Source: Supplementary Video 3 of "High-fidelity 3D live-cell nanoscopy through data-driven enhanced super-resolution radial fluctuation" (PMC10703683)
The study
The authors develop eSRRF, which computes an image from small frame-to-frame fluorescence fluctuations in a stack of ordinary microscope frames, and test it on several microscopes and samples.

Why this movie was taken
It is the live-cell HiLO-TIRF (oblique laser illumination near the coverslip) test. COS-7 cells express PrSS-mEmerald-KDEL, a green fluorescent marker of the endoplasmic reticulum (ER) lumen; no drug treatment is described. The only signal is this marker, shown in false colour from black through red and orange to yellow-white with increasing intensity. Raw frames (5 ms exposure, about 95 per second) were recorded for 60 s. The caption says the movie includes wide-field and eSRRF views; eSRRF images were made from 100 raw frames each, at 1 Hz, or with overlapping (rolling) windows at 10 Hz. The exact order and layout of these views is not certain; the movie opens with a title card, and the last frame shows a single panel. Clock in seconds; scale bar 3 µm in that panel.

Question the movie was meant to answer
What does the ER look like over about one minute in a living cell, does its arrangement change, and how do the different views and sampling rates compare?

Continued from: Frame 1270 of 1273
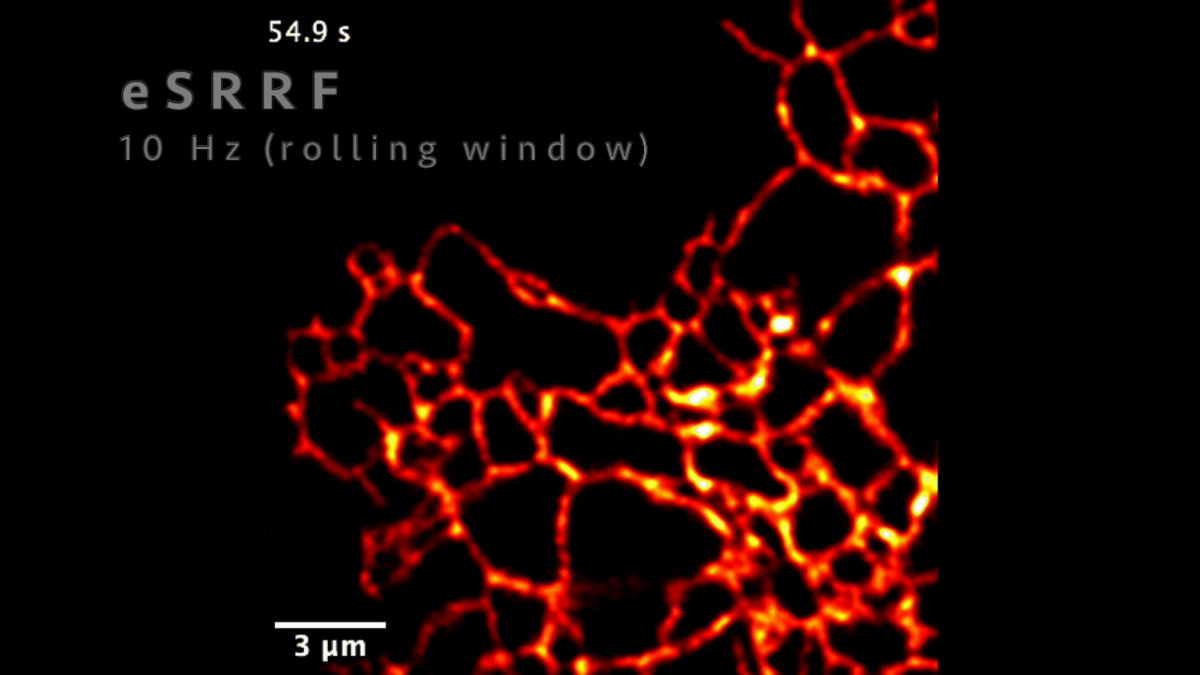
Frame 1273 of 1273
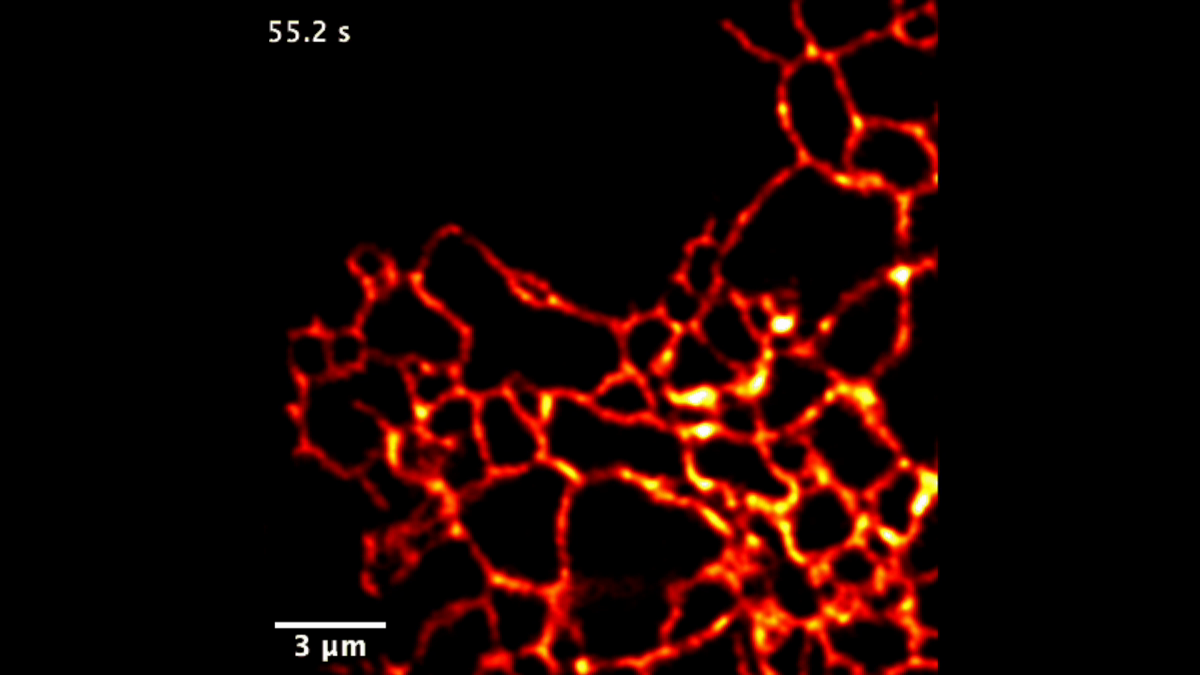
The ER makes no new connection or break in these last 0.3 s. Every junction and loop holds, including the free-ended spur in the sparse lobe and the hairpin's irregular tip, and the faint haze across the large lower polygon has not become a tubule. This stillness is weak evidence of a pause, because images 0.3 s apart share about 70% of their raw frames, so a brief tubule movement would be largely averaged out.

The free tips show that the network ends the movie with connections still open, not in a settled state. Over about 55 s, this undrugged ER kept its bright lumenal patches and long tubules while crosslinks grew, joined, slid and retracted, often within one to a few seconds. The 1 Hz views caught the outcomes. Rolling 10 Hz sampling better ordered the steps, but the motors and fusion proteins probably responsible remain unseen.

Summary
The ER of these COS-7 cells is a connected luminal network, filled by PrSS-mEmerald-KDEL, in which tubules meet mostly at three-way junctions. Over about 55 s it kept several long tubules and two bright patches near the dense region while continually exchanging crosslinks.

- Growth and joining: A tubule bridged the polygon below the patches by 6.9 s, another crossed the larger polygon beneath it between 5 and 6 s, one arched across its polygon by 12 s, and one divided the uppermost polygon near 44.6 s.
- Release and retraction: A polygon edge was free by 15.8 s and restored by about 29 s. A spike in the largest upper polygon grew about 2 µm from 26 to 27 s and retracted by 29 s.
- Sliding and closure: A small triangle collapsed to one junction between about 31 and 36 s. At 49.7–50.6 s a tubule end moved over 1 µm to the lower patch.

From other work, microtubule motors or growing tips pull tubules, atlastin fuses them, and membrane tension shortens them [PMC11494354]. None of these is labelled, so their roles here are inferred.

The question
The movie answers partly. It clearly shows a tubular polygonal ER whose arrangement changes within seconds inside a longer-lived framework (frames 127, 781, 466, 1273). Wide-field shows the main polygons, but the dense region looks patchy (frame 127). The 10 Hz replay covers the same seconds, and at the same clock time eSRRF separates much of that region into small loops (near frame 646).

At 1 Hz the outcomes are visible. Rolling 10 Hz orders steps better, as in the two bridges at 3–6.9 s (frames 583–670), the spike's growth and retraction (frames 892–982) and the rerouting near 50 s (frames 1132–1270 include it). Its windows still average about a second, so hazy tubules remain. The signal also fades, by roughly a tenth over 2–13 s in wide-field, probably from bleaching. Without an independent reference, fine loops cannot be fully verified.

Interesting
1. A long-lived eyelet. A small loop on the outer tubule persists from 0 to 55 s, while another small ring closes within seconds. It may encircle an organelle or have stabilised junctions. Its persistence is clear; the cause is a guess. Co-imaging endosomes, mitochondria and lunapark would test it.

2. Near-contact may not ensure fusion. The spike in the largest upper polygon comes within about 0.3 µm of the opposite tubule, waits about half a second and retracts; a strand in the uppermost polygon reaches across and holds. The first may have lost its pulling attachment before touching, or tethered without fusing, as many vesicles carrying a yeast atlastin relative do in vitro [PMC5562884]. My confidence is moderate, since contact is below the resolution. Faster volumetric imaging with labelled atlastin and microtubules would help.

3. The sparse lobe may simplify. Several small loops at 5.0 s give way to fewer, larger ones with free tips by 55.2 s. Lost microtubule support or light stress could cause this, but bleaching could also hide dim tubules, and one lobe may simply fluctuate. The direction is moderately clear, its cause unknown. Microtubule labelling and varied light dose, across more cells, would separate these.

